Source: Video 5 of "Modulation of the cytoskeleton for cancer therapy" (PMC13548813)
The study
The author develops computer vision tools to measure cytoskeletal dynamics, mainly of microtubules, in cancer cell lines and patient-derived organoids, with the aim of anticipating drug resistance.

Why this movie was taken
It belongs to the work on imaging living organoids grown in Matrigel from patient tissue, about 4 days after surgery. Cells were transduced with lentivirus to express EB1ΔC-2xEGFP, which marks the growing plus ends of microtubules (bright spots called comets); selection was tuned so that only some cells (20-30%) are labelled. No drug treatment is mentioned for this movie. Single grey-scale panel, spinning disk confocal, 60x water objective. The methods give one image every 0.5 s for one minute for such organoids, which fits the 121 frames, but no clock or scale bar is printed. The tissue of origin (prostate, rectal or other) is not stated for this file, and the match to the text rests on file number and content.

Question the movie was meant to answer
Can growing microtubule ends be seen and followed in the cells of a living patient-derived organoid, and where and how do they move?

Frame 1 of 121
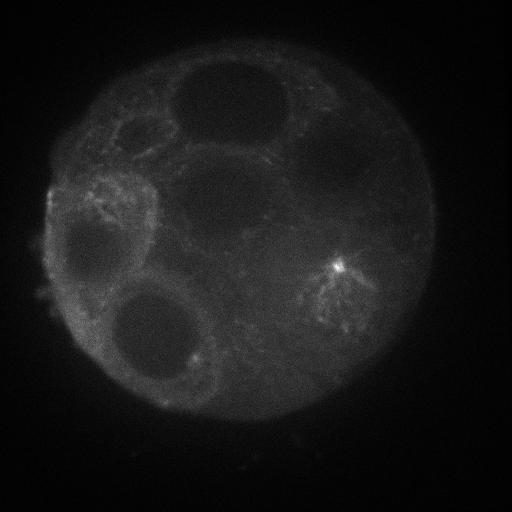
This organoid is a small, round ball of patient tumour cells, and the reporter shows where their microtubules are growing. In cells generally, tubulin adds at the plus end, and EB1 binds the freshly added, GTP-like lattice there but leaves as the lattice ages, so each growing end carries a short-lived comet. EB1ΔC keeps the microtubule-binding part but lacks the tail that recruits most partner proteins, which should limit disturbance of the cell. The movie asks whether these ends can be followed in living cells still packed in three dimensions.

Expression is uneven: two neighbouring cells at one edge carry more reporter in their cytoplasm than most others, as expected from partial labelling. Two small, dim projections, probably blebs, already stand out from the outer surface of these cells. Large dark ovals in them are probably nuclei, which exclude the reporter; some of the other dark spaces could be vacuoles or small lumens. One of the bright cells has a dense patch of short streaks beside its nucleus, while its neighbour has a compact spot at the nuclear edge, possibly a centrosome. Across the organoid, a brilliant focus sends out fibres over a rounded basket, so microtubules probably nucleate there. It could be a mitotic spindle pole or an interphase centrosome beside a nucleus. A single frame cannot give growth direction.

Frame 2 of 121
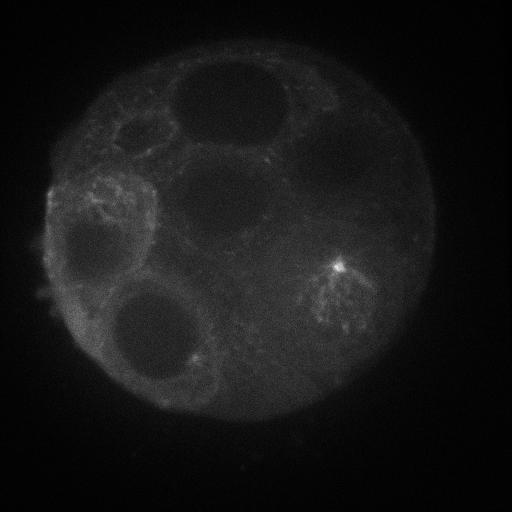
The organoid holds its architecture over this first step, about half a second if the stated frame rate applies: nuclei, cell borders and the two brighter cells stay in place. Only the fine EB1ΔC texture differs. Specks in the basket below the brilliant focus, and faint ones in the thin cytoplasm around the large dark spaces, are slightly rearranged. Growing ends are probably behind part of this, but in other cultured cells plus ends typically advance a few tenths of a micrometre per second, so each comet should move only a fraction of a micrometre here. Single specks therefore cannot be told from noise or given a direction.

The brilliant focus and the compact spot at the nuclear edge stay put, as expected if they are organising centres where new ends keep emerging, though so short an interval is weak evidence. Spindle pole and interphase centrosome both remain possible for the focus.

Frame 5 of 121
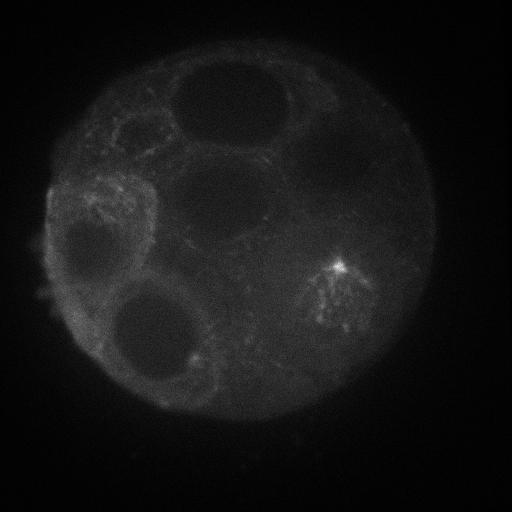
Microtubule growth is being renewed within arrays that themselves hold still over these three steps, about 1.5 s at the stated rate. In the brighter cell, the patch beside the nucleus reshapes: a loop of reporter breaks up and short streaks brighten or fade. Several of its brightest parts nevertheless stay almost in place. At typical growth rates a comet would advance only a few tenths of a micrometre, so this fits slow progress, successive comets sharing tracks, or some EB1ΔC bound along the lattice where expression is high.

The brilliant focus keeps its position and its flanking fibres, while texture within the basket changes between them, probably as ends grow away and new ones follow. Bright spots at the basket's far edge also persist, so not every spot here is a fast-moving end. Near the central dark oval, a short streak sharpens without clear travel; a growing end coming into focus would do this. Outward growth remains an inference.

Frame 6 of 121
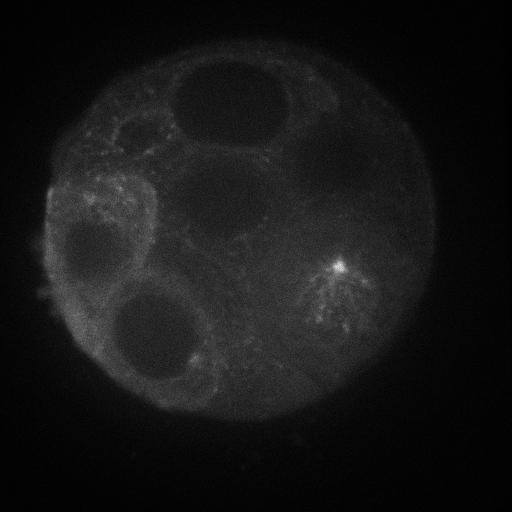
Microtubule ends keep turning over while the arrays hold their places. Below the brilliant focus, the basket's texture now resolves into thin lines that converge on the focus, strengthening the case that it organises these microtubules. They look more like fibres than isolated comets, so some EB1ΔC may sit along the lattice, or several ends may be lined up on shared paths. The spots at the far edge are still there. This does not yet separate a spindle pole from an interphase centrosome.

Beside the central dark oval, the short streak noted earlier has largely faded. A stalled end loses its EB1 binding sites, but an end growing out of the optical section would vanish in the same way, and noise contributes. Around the small dark compartment near the brighter cell, a streak has given way to separate dots, with no traceable path. In that brighter cell, the patch looks more punctate, but its main spots persist. The probable centrosome at its neighbour's nuclear edge also remains.

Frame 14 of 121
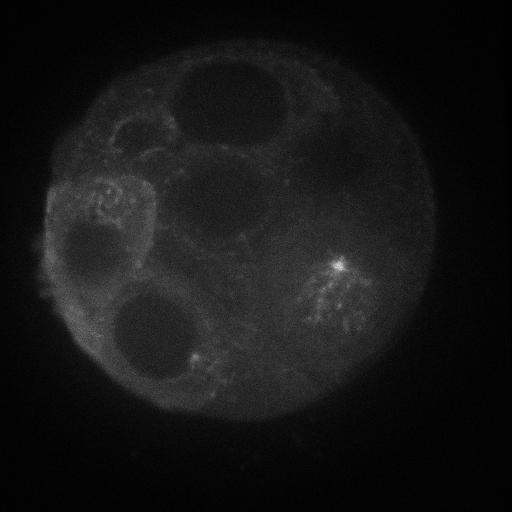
Over about 4 s, microtubule ends grow outward from the brilliant focus. Bead by bead the basket is too crowded to read easily, but its texture as a whole shifts away from the focus from frame to frame, the pattern expected of plus ends leaving an organising centre. The focus itself holds still. Far-edge spots rearrange, so those spots are less fixed than they first seemed. No dark nucleus is clear beside the focus, which would suit a spindle, but the section may pass above a nucleus.

In the brighter cell, the clustered dots beside the nucleus give way to curled tracks, while a streak along the nuclear edge persists. Ends probably bend as they grow through crowded cytoplasm, perhaps around organelles, though EB1ΔC on curved lattices would look similar. Beside the small dark compartment, a short streak lengthens into a smooth arc over several frames, although several comets or a microtubule tilting into focus could contribute. At the neighbour's nuclear edge, the compact spot sharpens with streaks beside it, favouring a centrosome.

The two projections on the brighter cells' outer surface draw back: the one nearer the neighbour flattens almost completely, as retracting blebs do, though focus could contribute.

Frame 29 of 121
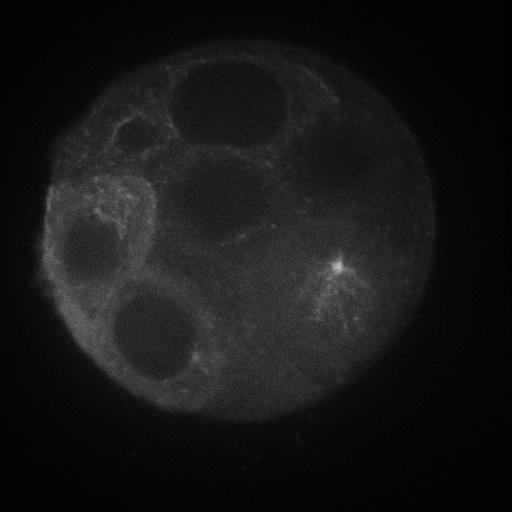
Microtubule ends keep growing along the surfaces of large structures while the cells hold still, over about 7.5 s. In the brighter cell, the curled tracks beside the nucleus loosen. A streak on the nuclear edge brightens midway through the interval, and its tip then advances steadily round the nucleus, frame after frame. Such continuous progress in one direction is what a growing plus end, or a small group of them, would do along the envelope, and it is hard to explain by focus alone.

At the central dark oval's lower rim, a bright spot stays in place throughout, while a beaded line forms beside it along the rim and then breaks up. The beads fit comets sharing a path; the fixed spot does not behave like a freely growing end, and may be a stalled end or a small organising site. The arc beneath the small dark compartment thickens and fades, whereas the one on its upper rim persists, perhaps a bundle repeatedly used by growing ends.

The basket's beads give way to finer rays fanning from the fixed focus, mostly to one side, and its texture still shifts outward. No second pole appears, so the identity of the focus stays open. The neighbour's probable centrosome sprouts clearer streaks, then dims, perhaps as ends leave the optical section. The remaining surface projection sinks to a low bump.

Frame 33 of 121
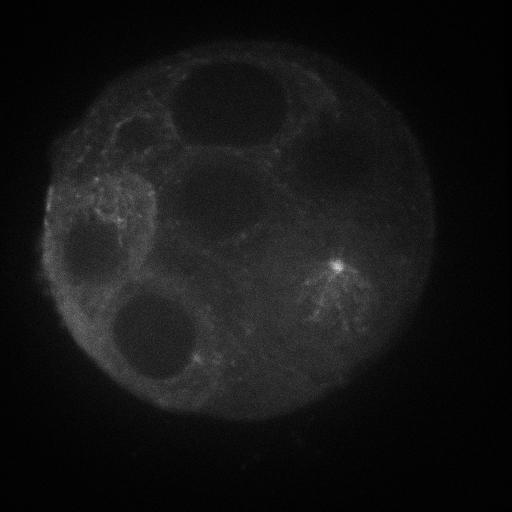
Microtubule growth continues around the brighter cell's nucleus over about 2 s, with the streak on its edge reaching a little further along the envelope and becoming more distinct. A bright spot then appears at the streak's upper end, in the last frame only. It may be a new comet following the same path or several ends crossing there. Another spot brightens at the patch's far margin over the last two frames, without a visible path. At this cell's outer border, a streak sharpens but stays in place, suggesting microtubules running along the cortex, although EB1ΔC on a stable lattice would look similar.

The neighbour's probable centrosome sharpens again, now with a short row of spots extending away from the nucleus. Such a row would fit successive ends leaving it, but no single spot can be followed outward.

The basket's rays now bow outward on both sides below the fixed focus. They could be curving over a nucleus or forming half a spindle; still no second pole is visible.

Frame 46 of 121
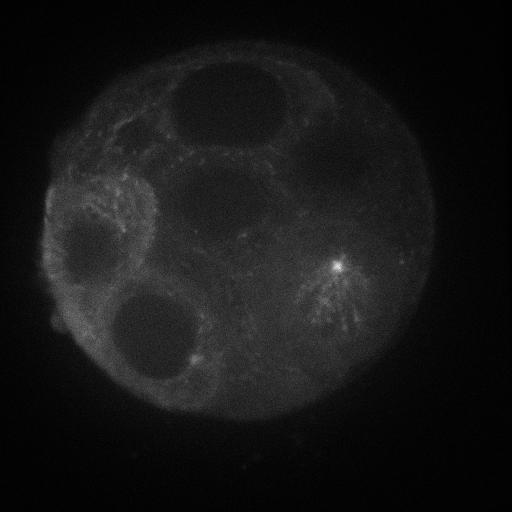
The brighter cells' outer surface probably puts out a new bleb during these 6.5 s, close to where the first projections sank back. A small, rounded bulge holding dim reporter appears within about a second, enlarges briefly, then persists. In other cells, membrane detaching from the actin cortex is pushed out by cytoplasmic pressure this quickly. A protrusion moving into focus is possible, and actin is unlabelled.

Inside the brighter cell, growing ends shift to new paths. The spot where the nuclear streak began lasts for several frames, so it was not a one-frame flash, and towards the end bright signal has moved on from it along the nuclear edge, as a slow end or successive ends following one track would. The streak's earlier lower part fades, while a diagonal line forms along the nucleus's upper edge, ending near that spot. The curled patch loosens into straighter streaks, as microtubule turnover or bending would produce.

The neighbour's probable centrosome loses its row of spots but stays bright. The fixed focus keeps feeding the basket, now divided into short radial streaks whose pattern still moves outward. Short rays also emerge on its opposite side, compatible with either spindle-pole asters or an interphase array.

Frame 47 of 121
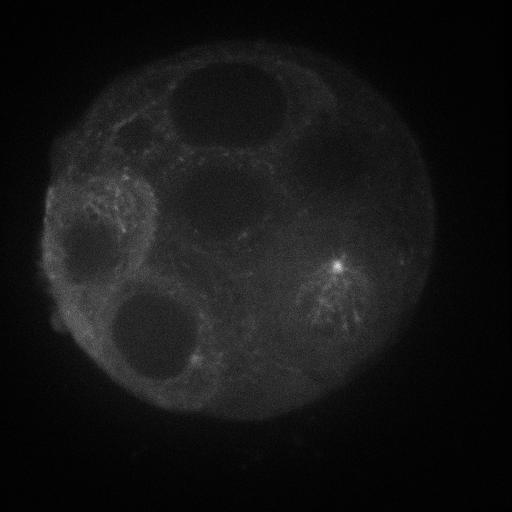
Little changes over this half-second step, and growing ends replace one another within arrays that stay put. On the brighter cell's nucleus, the diagonal line breaks up: its upper part remains, while the spot at its lower end holds position and now joins a short, steeper streak running up into the patch. The line may therefore have been two microtubule paths that briefly lined up, rather than one continuous track. A slow end or a crossing of paths would hold its place over so short a step, though noise alone could open such a gap.

The probable bleb neither grows nor retracts. In other cells, blebs expand quickly, then pause while actin reassembles beneath the membrane, so this pause fits but does not prove it. Below the fixed focus, the basket's streaks again look like finer, bowed lines, a change too small to show direction. The neighbour's probable centrosome dims slightly, within the flicker seen before.

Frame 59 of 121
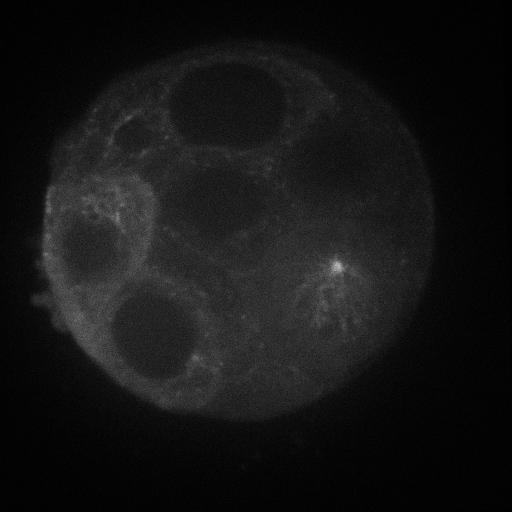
The brighter cells' outer surface stays active over these 6 s: beside the first bleb, which begins to shrink slowly, a second protrusion appears about halfway through and lengthens into an uneven, pointed projection. Pressure may be pushing out another bleb where the cortex is weak, but the narrow tip could also be an actin-driven protrusion. No comet is seen entering it, so microtubule growth need not drive it.

Within the brighter cell, growing ends travel from the patch toward the nucleus. A bright streak in the patch advances smoothly to the nuclear edge, at a pace like the basket's, and a thin straight line briefly continues from it along the envelope. At the lower boundary of the central cell, faint dotted lines appear, and one comet there can be followed for about 4 s as it runs along the boundary toward the brighter cell, moving faster than the others, so growth along this cortex is seen directly rather than guessed. Streaks renew around the small dark compartment.

The fixed focus keeps its basket, with short rays to the sides and still no visible second pole.

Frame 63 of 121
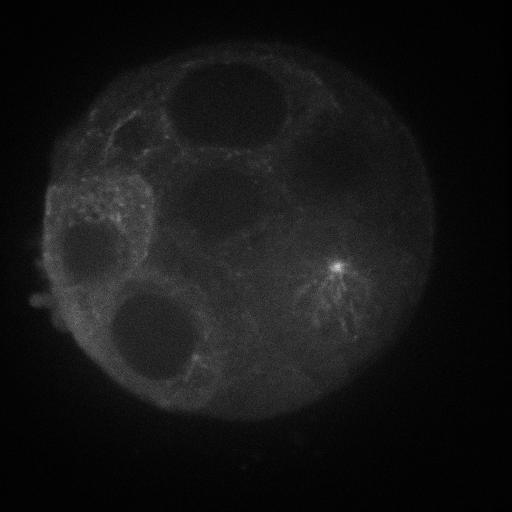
Microtubule growth remodels several arrays over about 2 s, while the newest surface protrusion settles. Its uneven, pointed tip rounds into a smooth knob within the first half second or so and then holds that shape. This favours a pressure-inflated bleb over the actin-driven protrusion I left open, though tilt or focus could contribute.

Beside the small dark compartment, the persistent upper streak extends down one side into a nearly continuous arc, most clearly in the last step. That jump seems long for a single comet, so several ends, or a microtubule bending into focus, probably share this curved path.

In the brighter cell, the patch breaks into dots around small dark gaps, perhaps organelles, while its spot at the nuclear edge persists. The neighbour's probable centrosome regains a streak leading away from its nucleus.

Below the fixed focus, rays sharpen into longer lines, and single beads close to the focus can be followed moving away from it, as plus ends growing out of a centre would. A spot at the basket's far edge barely moves, so ends there may be slowing, stopping or turning out of the optical section.

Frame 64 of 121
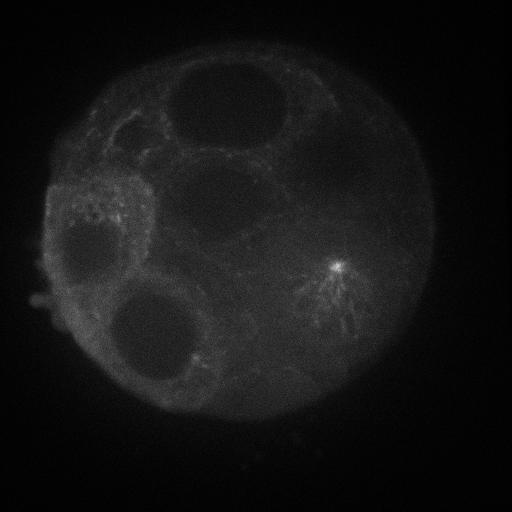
The organoid's microtubule arrays hold their layout over this half-second step, while the comets marking them flicker. In the brighter cell, the persistent spot at the nuclear edge resolves into a short, upright streak at nearly the same place. A slow end or two overlapping ends would look like this, but so would a small focus change.

The arc around the small dark compartment keeps its upper part, but its newly lit lower side has already become fainter and patchier. A microtubule that briefly tilted into focus, or noise, now explains that extension at least as well as several ends growing along it.

The neighbour's probable centrosome stays bright but loses most of the streak leading from it, with a small spot left close by. Below the fixed focus, the rays persist while their far-edge spot dims in place, giving no evidence of outward travel. The newer bleb keeps its rounded shape.

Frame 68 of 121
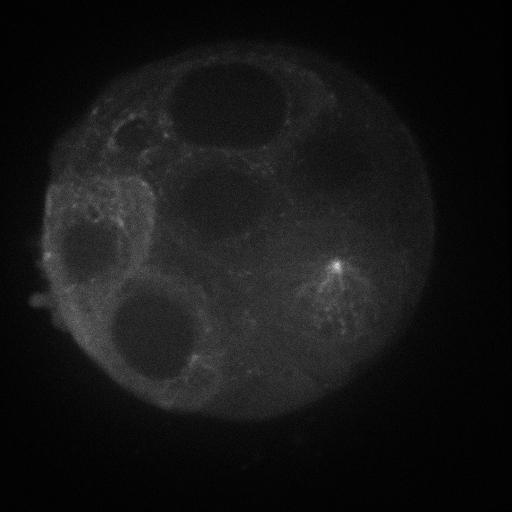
Growing ends refill the same microtubule arrays over these 2 s, and one site lights up again at the surface of the brighter cell. A spot on its outer border, near the blebs, brightens steadily through the interval at a place that had flickered a few seconds before. It may be an end reaching the cortex, or several gathering there, but no approach path is visible and a structure entering focus would look alike.

Around the small dark compartment, the long upper arc breaks into a beaded, more closed ring with a bright spot low on one side. Its lower side therefore lights again, supporting a curved path repeatedly used by ends, although the compartment also looks rounder, so a focus change could contribute.

Below the fixed focus, long rays give way to beads, while a bowed line remains on each side. Ends spreading over a rounded surface would fit, as would half a spindle. The neighbour's probable centrosome briefly regains its outward streak, then stretches along the nuclear edge. The newer bleb holds its shape, while the older one continues to sink slowly.

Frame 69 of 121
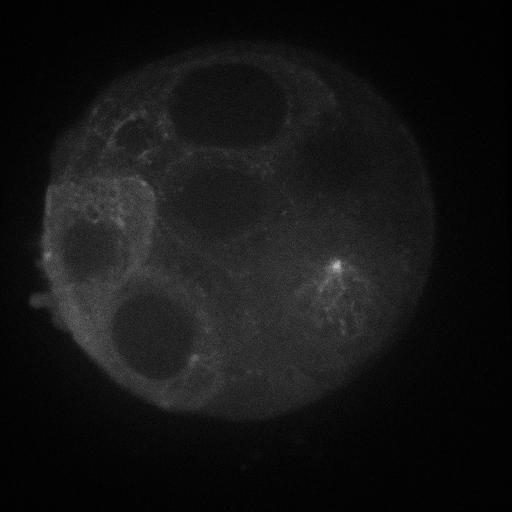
Little changes over this half-second step: growing ends flicker within arrays that hold their places. The spot on the brighter cell's outer border, which has been brightening for about 2 s, is still there and has not moved along the cortex. Persistence makes noise unlikely, but a comet growing at typical speed would usually move on or fade within seconds, so a stalled or captured end, or a small cortical structure, is still possible.

The neighbour's probable centrosome draws back from its stretched shape to a compact spot at the same nuclear edge. The stretch therefore probably came from ends briefly lying beside it, not from the centrosome moving.

Below the fixed focus, the beads link into short, wavy lines. Such rapid switching between dots and lines suggests that EB1ΔC marks several closely spaced ends, or some lattice, along the same microtubule paths. The ring around the small dark compartment becomes patchier again, and the blebs are unchanged.

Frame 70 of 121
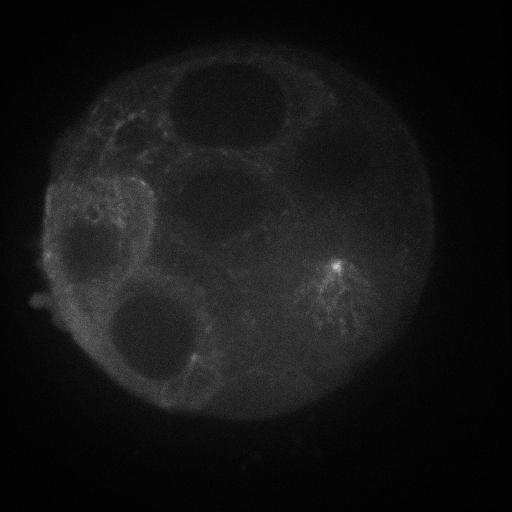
The organoid keeps its microtubule layout over this half-second step, but several curved surfaces sharpen together. On the brighter cell's inner corner, the single bright spot becomes a short row of dots following the cell border. The upper rim of the central dark oval shows a clearer beaded arc, and a small rounded compartment beside the neighbour's nucleus gains a more distinct outline. Ends growing along these surfaces could contribute, but so many simultaneous changes more likely reflect a slight shift in focus or of the organoid itself.

Below the fixed focus, the rays spread into a wider fan, too quickly for growth from the focus alone, so ends already in the basket have probably come into view. The outer-border spot stays put but dims and broadens, still compatible with a stalled end or a small cortical structure. The neighbour's probable centrosome stays compact, and the bleb remains extended.

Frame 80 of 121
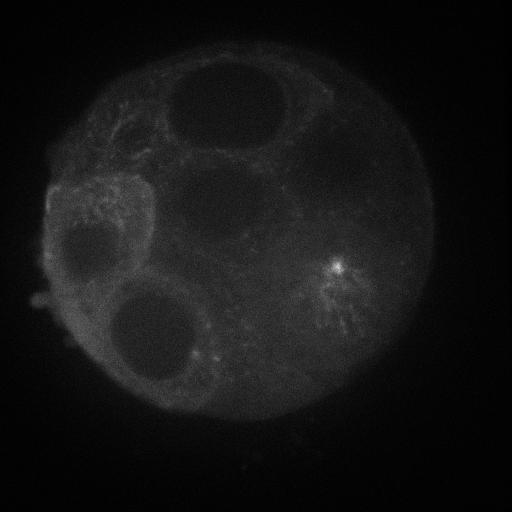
Growing ends redistribute over these 5 s, most clearly around the organising centres. The fixed focus broadens into a small star with short rays on its far side, while the basket's outer rays on one side fade and the rest become beaded. A burst of new ends leaving the centre would look like this, as would the centre shifting slightly in depth; no second pole appears.

Beside the neighbour's probable centrosome, a second spot brightens about midway and creeps away from it, at roughly half to two-thirds the pace of the basket's beads. That outward motion favours a slowly growing end leaving the centrosome over a second centriolar structure, though an end seen nearly end-on is possible. The rounded compartment there loses its outline, supporting the focus shift suggested earlier.

In the brighter cell, two bright spots flare in the patch, one at the nuclear edge, then give way to fine grain. Its outer-border spot becomes a short inward streak and fades, favouring a microtubule end over a permanent cortical structure. Around the small dark compartment, the ring opens into separate streaks.

On the outer surface, the knob-like bleb persists, but the oldest bleb has now flattened away, roughly 20 s after it rose. As it goes, a new small bulge appears further along the border within the last second or so.

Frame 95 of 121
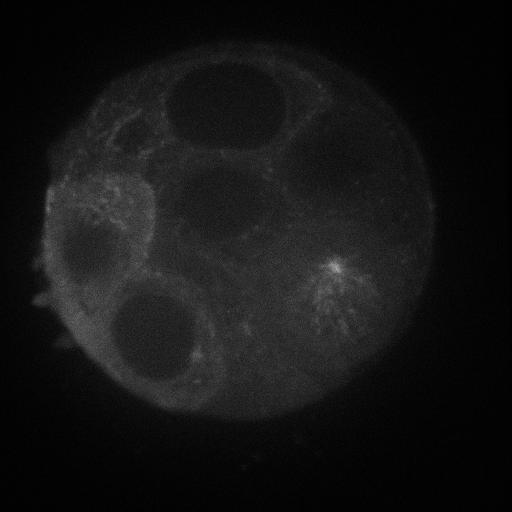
The brighter cells' surface becomes more active over these 7.5 s. A third small protrusion emerges from the outer border about halfway through, near a bright cortical spot. The small bulge on the other side of the persistent bleb lengthens, while that bleb keeps its length but loses its rounded outline for a more pointed one. Renewed pressure-driven blebbing is likely, but the pointed shapes reopen a role for actin, and no comet is seen entering them.

The fixed focus changes late, from a compact point to a dimmer, broader star with short rays on its far side, while the basket's fan widens. New ends may be leaving in more directions, though dimming of the centre itself suggests it shifted slightly in depth. There is still no second pole.

The neighbour's second spot fades while its probable centrosome remains, so that spot was more likely a slow or end-on microtubule than a second centriolar structure. In the brighter cell, beaded tracks regather along the nucleus's upper edge.

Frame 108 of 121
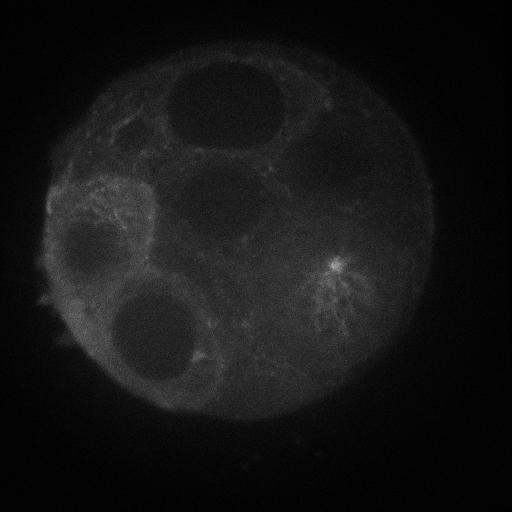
The brighter cells' surface probably pulls more of its protrusions back over these 6.5 s. The persistent bleb shortens gradually into a smaller point, and the bulge above it shrinks too, while the bulge on its other side remains. In other cells, actomyosin rebuilt beneath the membrane retracts blebs over one or two minutes (PMC4632591); this decline after a rapid rise has the same form but is faster, and tilting out of focus could contribute.

Inside the brighter cell, microtubule ends repeatedly rearrange the patch: loops become dots around small dark gaps, then finer lines. A diagonal streak beside the nucleus is distinct only at the end, so its growth direction is unknown. At the outer corner, reporter persists and extends into a curved line, favouring ends gathering along the cortex.

The fixed focus regains a compact core within about a second, then broadens again before the end, so its earlier star shape was a passing fluctuation. Its basket's beads join into branching, bowed lines that still shift outward from the focus. The neighbour's probable centrosome extends a short wedge away from its nucleus, as newly emerging ends could produce.

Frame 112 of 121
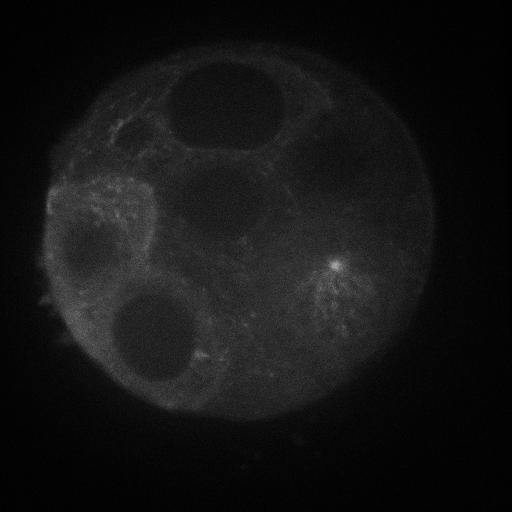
Growing ends turn over on short-lived paths over these 2 s, while the organising centres stay anchored. In the brighter cell, the diagonal streak beside the nucleus stays nearly in place for about 1.5 s, brightens at its upper end, then breaks into dots as the patch's fine lines become granular. A lone comet would probably have shifted along the path, so several ends or some lattice-bound EB1ΔC more likely lit one microtubule track, which then lost signal or left focus. The curved line at the outer corner persists, supporting a lasting cortical array.

The fixed focus tightens again as the basket's branching lines dissolve into short beads, so its broadening was another passing fluctuation. The neighbour's probable centrosome narrows into a short outward streak with faint spots beyond, compatible with departing ends, though none can be tracked. The small dark compartment's rim becomes clearer, perhaps partly through focus. The persistent bleb looks slightly blunter and dimmer, at most a weak continuation of its retraction.

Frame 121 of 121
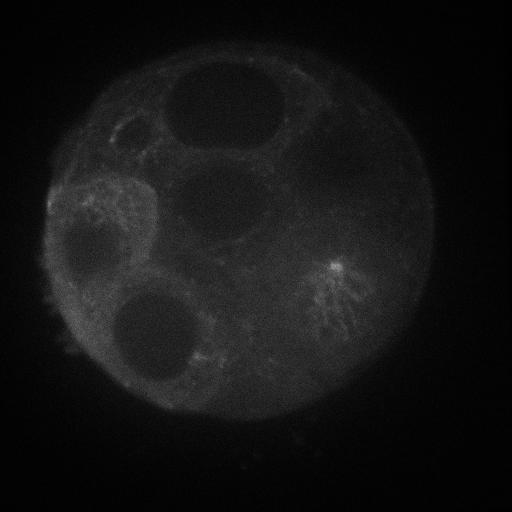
Microtubule growth keeps redrawing paths around stable centres in these last 4.5 s. In the brighter cell, a short forked streak appears on the outer side of the patch within about 1.5 s and stays nearly in place, while a second, nearer the nucleus, brightens and fades within about 2 s. The first suggests slow or successive ends on one track, the second a passing group of ends, though depth changes could contribute. The arc around the small dark compartment becomes continuous, then patchier, again on the same curved path.

The focus broadens again as the basket's beads join into long, bowed rays, and single beads still move outward along them. No second pole has appeared in the whole minute, so spindle and interphase array remain unresolved. One bleb shrinks to a nub while its neighbour becomes more distinct, so retraction is not uniform.

The movie shows that growing ends can be seen in this organoid, around nuclei, compartments and probable centrosomes. Around the brilliant focus their outward direction has been a property of the movie from start to end, and some single comets can be followed for several seconds, although most are lost sooner in the crowd or as they leave the optical section.

